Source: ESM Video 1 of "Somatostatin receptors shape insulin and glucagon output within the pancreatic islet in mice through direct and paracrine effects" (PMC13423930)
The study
The authors image calcium and cAMP in alpha and beta cells of isolated mouse islets under continuous perfusion, and test how somatostatin acts on each cell type.

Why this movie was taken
It illustrates an image-analysis step, the clean-up of alpha cell regions of interest (ROIs) for light bleeding in from neighbouring beta cells. One intact islet expresses the calcium sensor GCaMP6s (brighter when calcium rises) in all islet cells. Left panel: raw GCaMP6s signal in greyscale. Right panel, computed from the recording: alpha cell ROIs in green; nearest-neighbour beta cells in red, with their signal spread drawn as red circles fading outwards; signal identified as contamination in yellow. Cell type was assigned from the response to adrenaline. The printed clock runs from 0 to 140 min. A scale bar is drawn but its length is not given. The perfusion schedule for this movie is not stated; related recordings use changes in glucose, amino acids, somatostatin and adrenaline. An opening caption warns of flashing patterns.

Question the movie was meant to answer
When and where does the calcium signal change across the islet, and how does signal within alpha cell ROIs relate in space and time to that of neighbouring beta cells?

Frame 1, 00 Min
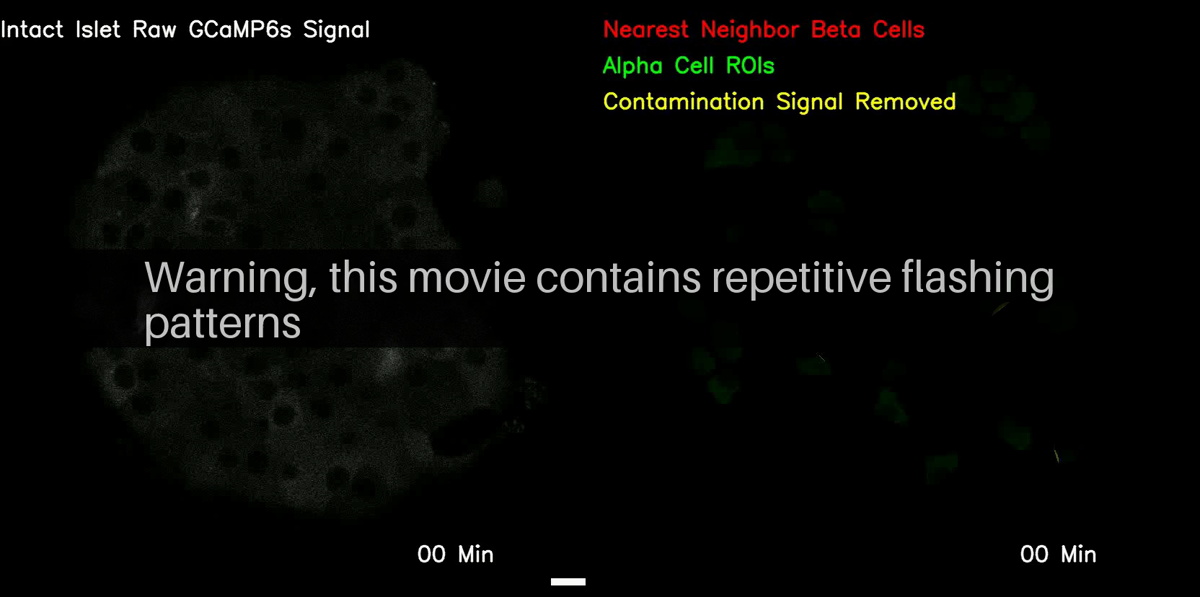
An isolated mouse islet is a small electrically active organ. Its beta cells, the majority, secrete insulin. Alpha cells, sparser and in mouse mostly near the rim, secrete glucagon, and delta cells release somatostatin that restrains both. From other work, glucose metabolism closes beta cell KATP channels, the membrane depolarises and calcium enters. Gap junctions spread that excitation, so beta cells tend to pulse together, while alpha cells fire more independently and respond to amino acids and adrenaline. Every islet cell here carries GCaMP6s, so cell type has to come from the adrenaline response, and light from a beta cell pulse can be mistaken for alpha cell calcium next door. The movie tests that overlap.

At the start the islet is largely quiet. Most cells show only faint cytoplasmic GCaMP6s around dark nuclei, from which the sensor is largely excluded, and no beta cell spread is evident around the alpha ROIs. A few scattered cells are brighter, which suggests higher calcium, though sensor level could also differ. The alpha ROIs sit in small clusters, many toward the periphery, with weak signal and only slivers marked as contamination. A labelled recording of this same islet (ESM Video 2) gives 5.5 mM glucose here, so beta cells are probably below their glucose threshold. The caption hides the islet's middle.

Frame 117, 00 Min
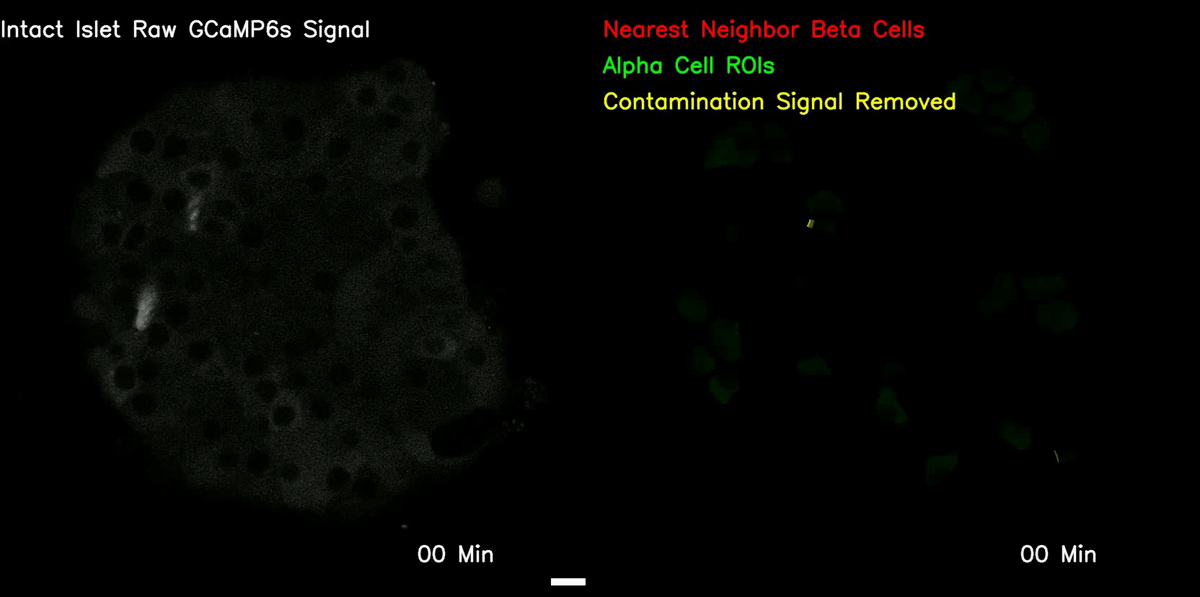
Single cells in the islet are firing on their own while the beta cell mass stays quiet. An elongated cell in the islet's outer part keeps its GCaMP6s signal high or slightly higher, and a second elongated bright cell lies nearby, where the caption hid it before. Across the islet, a cell that was bright at the caption's lower edge has dimmed. Such a fall within the first minute fits calcium being cleared after a brief transient, so for that cell a fixed difference in sensor level is now unlikely. The slender shape and independent firing make delta cells a possible identity, but nothing here proves it.

The alpha ROIs remain weak, with no beta cell spread visible. One small contamination patch has appeared at the edge of an alpha ROI, right beside the first elongated cell, so light from that cell probably spills in. The uncoordinated activity still suggests sub-threshold glucose.

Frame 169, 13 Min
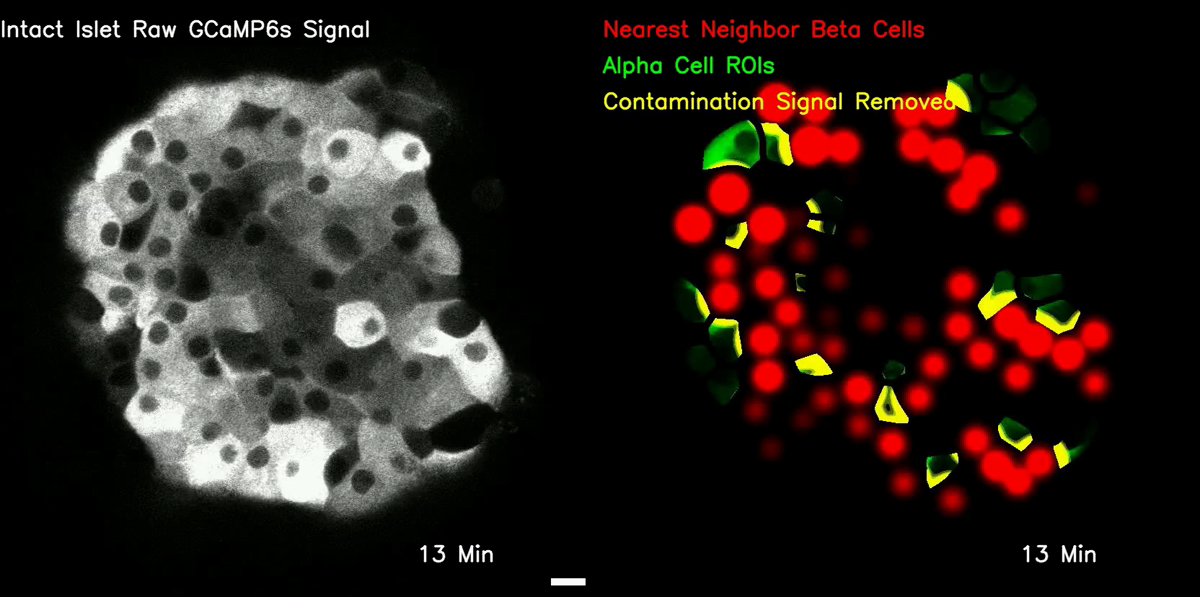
Between about 12 and 13 minutes the beta cell mass switches from silence to a large, near-synchronous calcium rise, and GCaMP6s now fills most of the islet around dark nuclei. A labelled recording of this same islet (ESM Video 2) puts a step from 5.5 to 16.8 mM glucose at about 12 min, so KATP channels probably close, calcium channels open, and gap junctions help recruit neighbours. The outer beta cells rise first and the centre still lags at 13, through earlier glucose arrival at the rim, weaker central excitability or poorer light collection.

Until then only scattered cells flickered independently. The first "elongated cell" now looks like a process from a cell body, and another thin process flickers repeatedly from about 2 to 10 minutes. Such processes strengthen the delta cell guess without proving it. Half a minute before the mass rise, at 12, one cell at the edge of the large rim alpha ROI brightens alone. It could be a true alpha cell or an early beta cell; in other islets the first beta responders are more excitable and less coupled (PMC9506623).

Most alpha cells remain dark beside bright beta cells. Contamination is concentrated along alpha ROI edges facing active beta cells, as bleed-through predicts, though small ROIs are almost wholly flagged. The rim alpha ROI keeps strong unflagged signal, which could be true alpha calcium or residual spill.

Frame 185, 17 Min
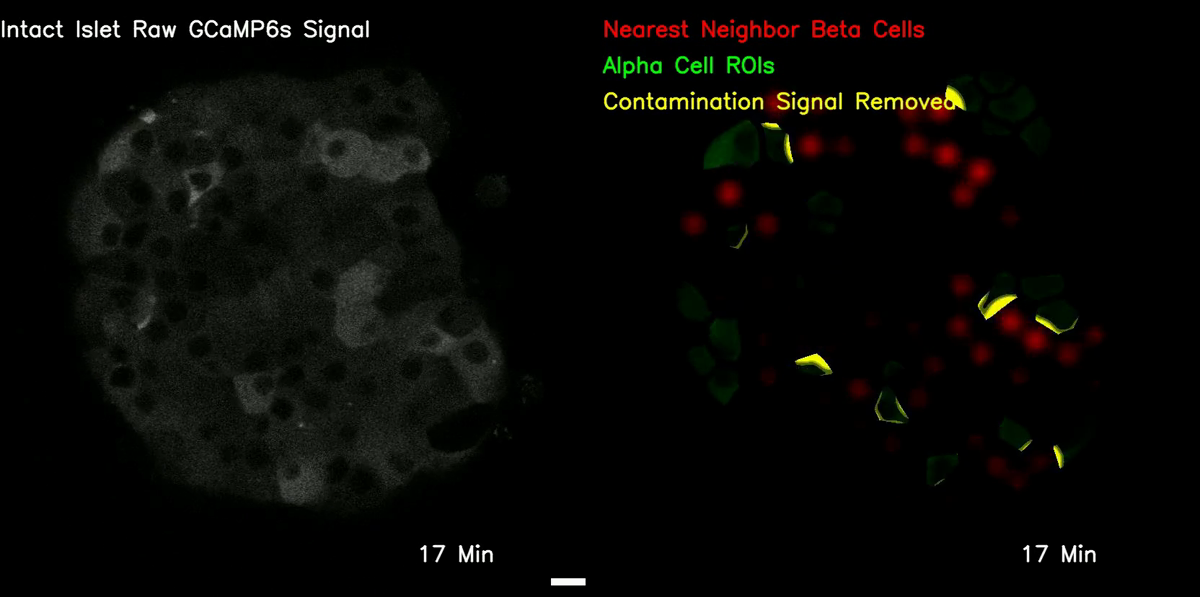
The beta cell mass completes one large calcium transient and returns close to baseline. GCaMP6s climbs further until about 14 minutes, when the centre joins in, so the central dimness noted earlier was at least partly later recruitment. Calcium then falls across the islet, unevenly from cell to cell, over about three minutes, with a brief partial rebound at 16. This fits a first-phase response: calcium channels probably close as potassium currents repolarise the cells, while pumps clear calcium into the ER and out of the cell. The labelled recording of this islet keeps glucose at 16.8 mM with no added somatostatin, so the fall arises within the islet rather than from the perfusate.

A few cells keep their own timing. One cell body with a thin process brightens after its neighbours peak, and another with a tapering tail outlasts them, both delta-like.

Contamination shrinks to slivers as beta cells dim. The rim alpha ROI, however, outshines its neighbours at 15 minutes, so spill alone cannot explain it. Real alpha calcium or a misassigned beta cell is more likely.

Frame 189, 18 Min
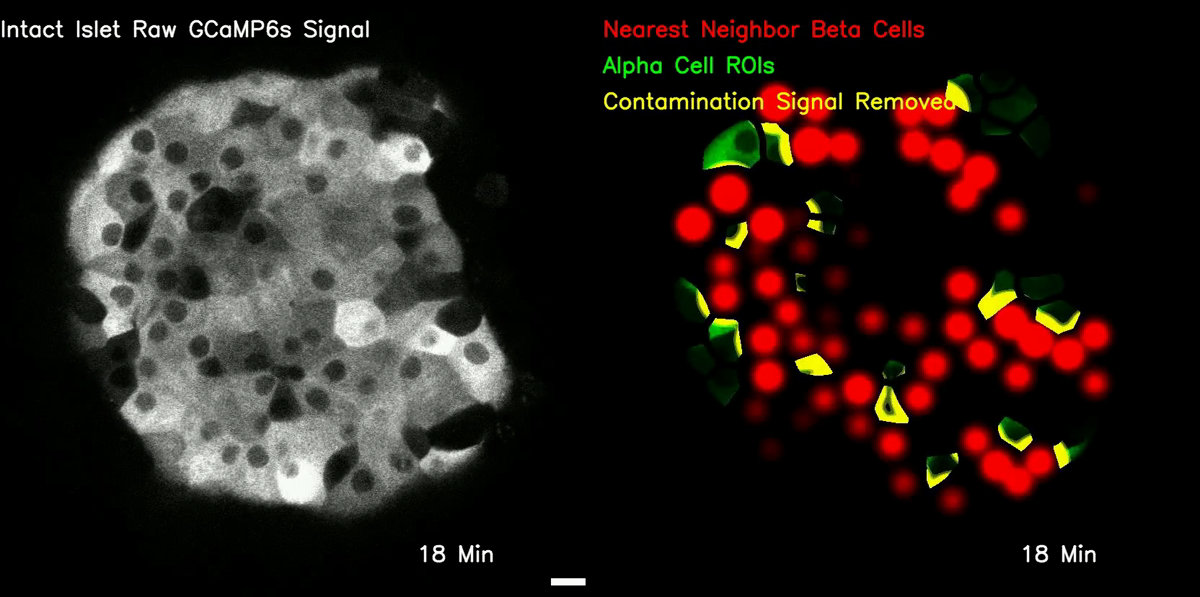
The beta cell mass fires a second, near-synchronous calcium pulse, rising in two successive samples, probably within tens of seconds. Such a quick return argues against stimulus withdrawal or lasting inhibition at 17 minutes; the islet is more likely entering the oscillations that follow a first phase. Recruitment is patchy: scattered cells outshine the rest early on, but rim and centre reach half of their rise within seconds of each other, so the dimmer centre reflects a smaller signal rather than a clear delay. No single origin is resolved. The speed fits electrical coupling through gap junctions. Some cells with residual signal at 17 minutes become the brightest, through higher excitability or more sensor.

Many alpha cells stay dark with sharp outlines, so the beta pulse does not recruit them. Contamination spreads inward from their beta-facing edges, as spill predicts. The rim alpha ROI instead brightens broadly again with this pulse; its in-step behaviour makes misassignment or under-corrected spill more likely than independent alpha firing. The delta-like cell with the process starts brighter than its neighbours, then no longer stands out.

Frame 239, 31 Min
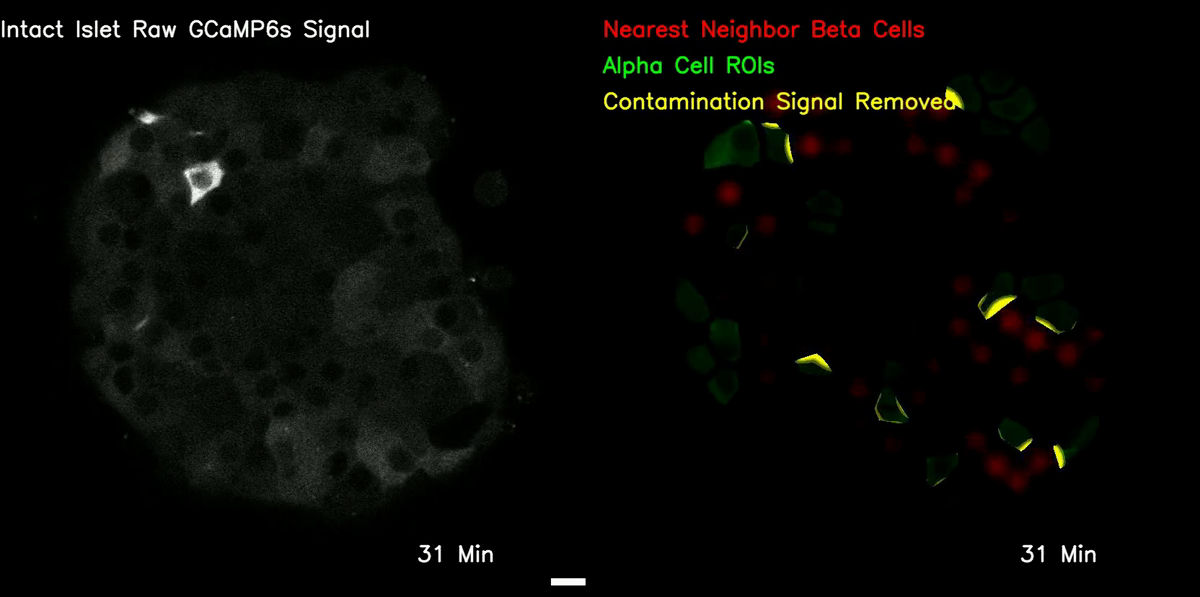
The beta cell mass now oscillates quickly and less uniformly. After the 18 min pulse, GCaMP6s rises and falls about every two to three minutes, peaking near 19, 21, 23, 26 and 28 to 29, with incomplete troughs between. At 26 it is strongest in the lower rim, and by 29 along one flank and the lower rim, while the centre and opposite side stay dimmer. By 31 almost every beta cell is quiet. Such cycles probably reflect metabolic and calcium feedback on potassium channels, with gap junctions spreading excitation incompletely. The labelled recording of this islet shows constant 16.8 mM glucose and no added somatostatin, so the rhythm is the islet's own.

The angular cell with the process, seen earlier as delta-like, is bright at 26 and 31 but not at 24, and outlasts the beta mass as it falls silent; a thin process elsewhere also remains visible. The cell is drawn neither as alpha nor as neighbouring beta, which fits a delta cell without proving it; whether it restrains its neighbours is unknown.

Many alpha cells stay dark at 29. Contamination shrinks by 31, persisting mainly beside beta cells with residual signal. The rim alpha ROI again follows the beta pulse, supporting misassignment or residual spill.

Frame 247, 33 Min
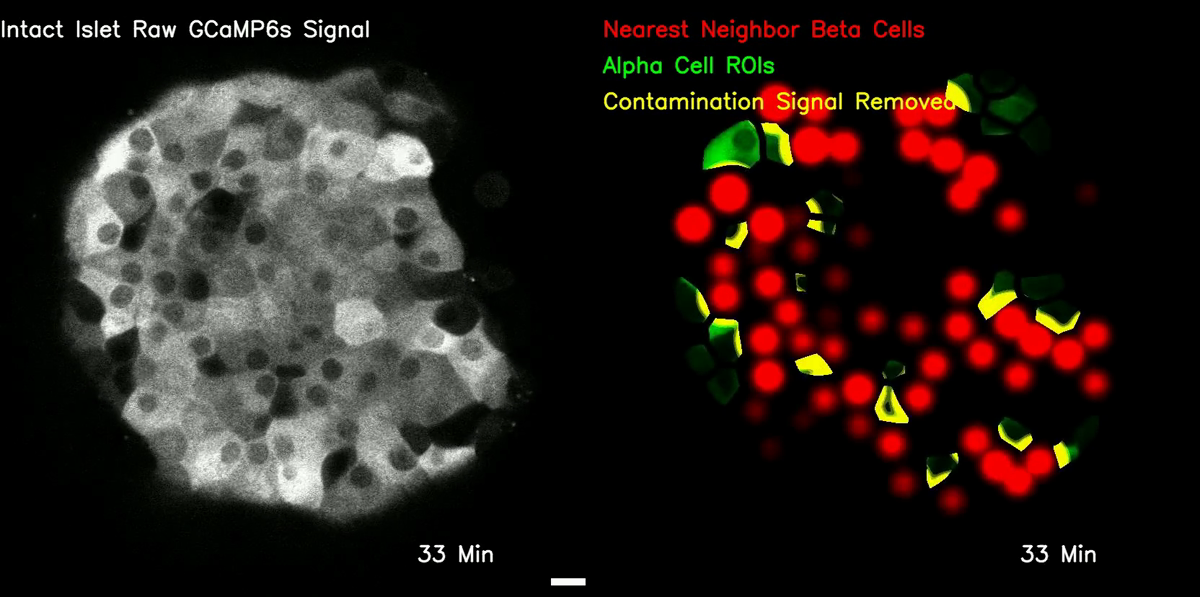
The beta cell mass starts another large calcium pulse and, within about a minute, recruits most of the islet. GCaMP6s shows first in scattered rim cells, especially on the flank that kept residual signal at 31 min, and the rest follow almost at once: the centre reaches half of its rise only seconds after the rim. This fits repolarisation ending as ATP recovers and KATP channels close again, with gap junctions recruiting the islet nearly together. The return makes lasting inhibition an unlikely cause of the 31 min silence.

The angular delta-like cell dims as its neighbours begin to rise, briefly brightens again, then blends into them. It fires brief, independent transients rather than staying high; a delta cell remains likely but unproven.

Many alpha cells stay dark and sharply outlined inside the active tissue. Contamination thickens on their beta-facing edges and almost fills small ROIs, as spill predicts. The rim alpha ROI rises in step with the beta cells, again suggesting misassignment or residual spill.

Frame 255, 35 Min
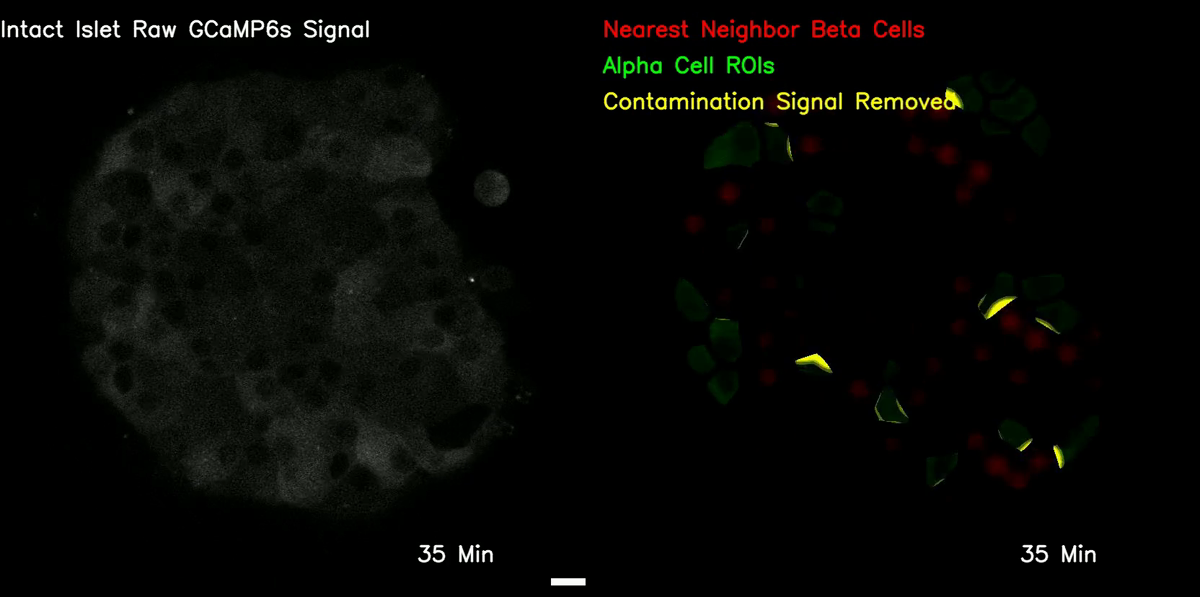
The beta cell mass ends its calcium pulse almost together. GCaMP6s falls steeply within about a minute, then fades to near baseline by 35 min. Centre and rim lose half of their signal within seconds of each other; the centre merely looks darker because it starts dimmer, and single rim cells that were brightest remain visible longest. Such a shared fall fits coupled cells: probably ATP consumption and calcium-activated potassium currents repolarise them, calcium channels close, and pumps clear calcium.

As the beta cells fall, the same angular cell that outlasted them at 31 min, a small cell with a short process beside an alpha pair, brightens around its nucleus, then fades by 35. It stayed dark late in the pulse and is drawn as neither alpha nor neighbouring beta. Firing again while its beta neighbours fall strengthens the delta reading without proving it.

Small alpha ROIs lose most of their flagged signal as beta cells dim, as spill predicts. No alpha cell rises in exchange. The rim alpha ROI fades with the beta cells again.

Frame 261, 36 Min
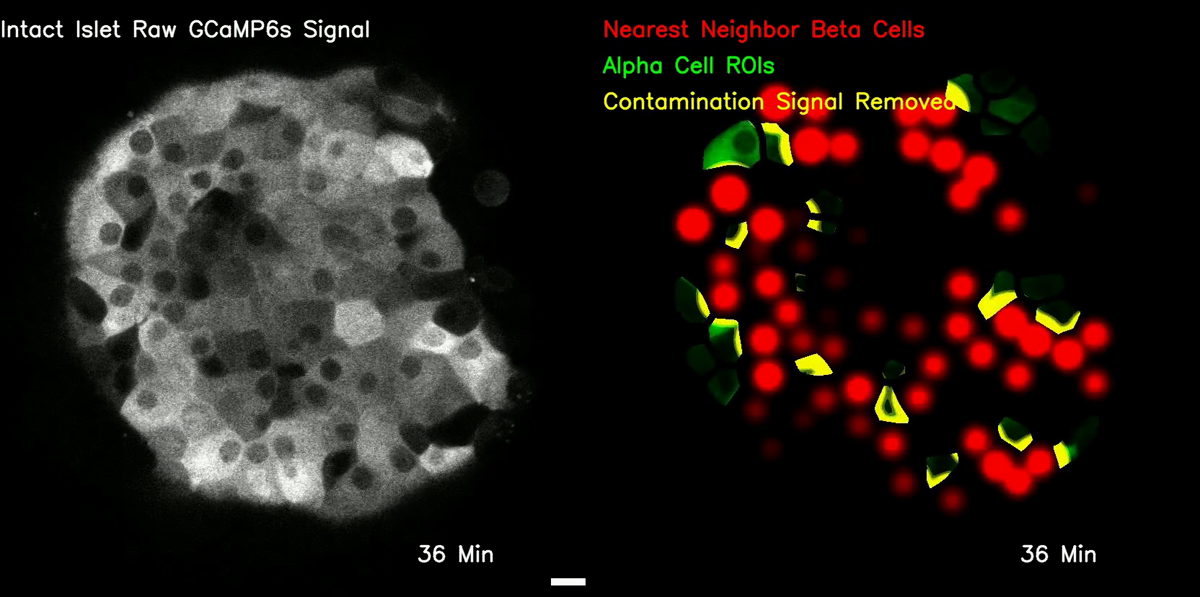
The beta cell mass fires again after only a brief near-baseline phase, so the previous fall was the end of one oscillation rather than lasting inhibition. A few scattered cells brighten around their nuclei first, while rim beta cells are only beginning to rise. GCaMP6s then climbs across most of the islet, and the centre lags the rim by roughly a quarter of a minute and stays dimmer. Probably KATP and calcium-activated potassium currents have relaxed enough for the more excitable cells to depolarise, with gap junctions pulling in the rest.

One early cell is the angular one beside the alpha pair that flashed as the last pulse ended. Firing at both edges of the beta pulse shows its own timing, which fits a delta cell without proving it.

Many alpha cells stay dark. Contamination thickens on beta-facing edges and nearly fills some small ROIs, as spill predicts, while the rim alpha ROI again follows the beta cells across its whole width.

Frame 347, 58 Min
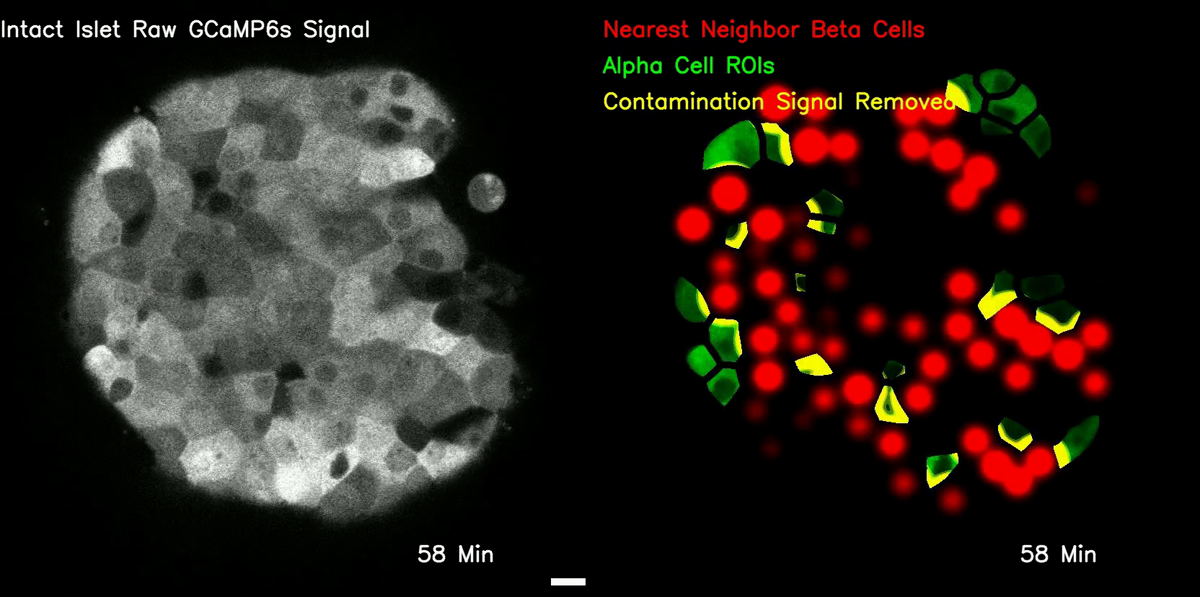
Alpha cells now join the beta cells, the first islet-wide alpha activation in this movie. Beta cells peak near 37, fall by 39 while the delta-like cell beside the alpha pair flashes again, and are already climbing into another pulse by 40, with most alpha cells still dark. Between 41 and 42 alpha ROI signal jumps about fourfold within a minute, and the beta cells and a round cell detached from the islet brighten too. The labelled recording of this islet adds glutamine, alanine and arginine to 16.8 mM glucose at about 40 min, which explains a response too widespread for gap-junction spread: amino acids probably depolarise both cell types through transport currents and metabolism.

Alpha cells then diverge: flank cells beside the notch darken by 50 to 54, while the opposite rim cluster and the far end cluster retain more signal. Beta cells stop returning to baseline and settle on a high plateau that sags by nearly a third by 58.

Much alpha signal lies unflagged, away from beta-facing edges. Two almost wholly flagged inner ROIs overlie cells that outshine their neighbours at 43 and later darken within bright tissue, suggesting the correction also removes real alpha calcium. Nuclei fade by 58, so slight focal drift may contribute to single-cell changes.

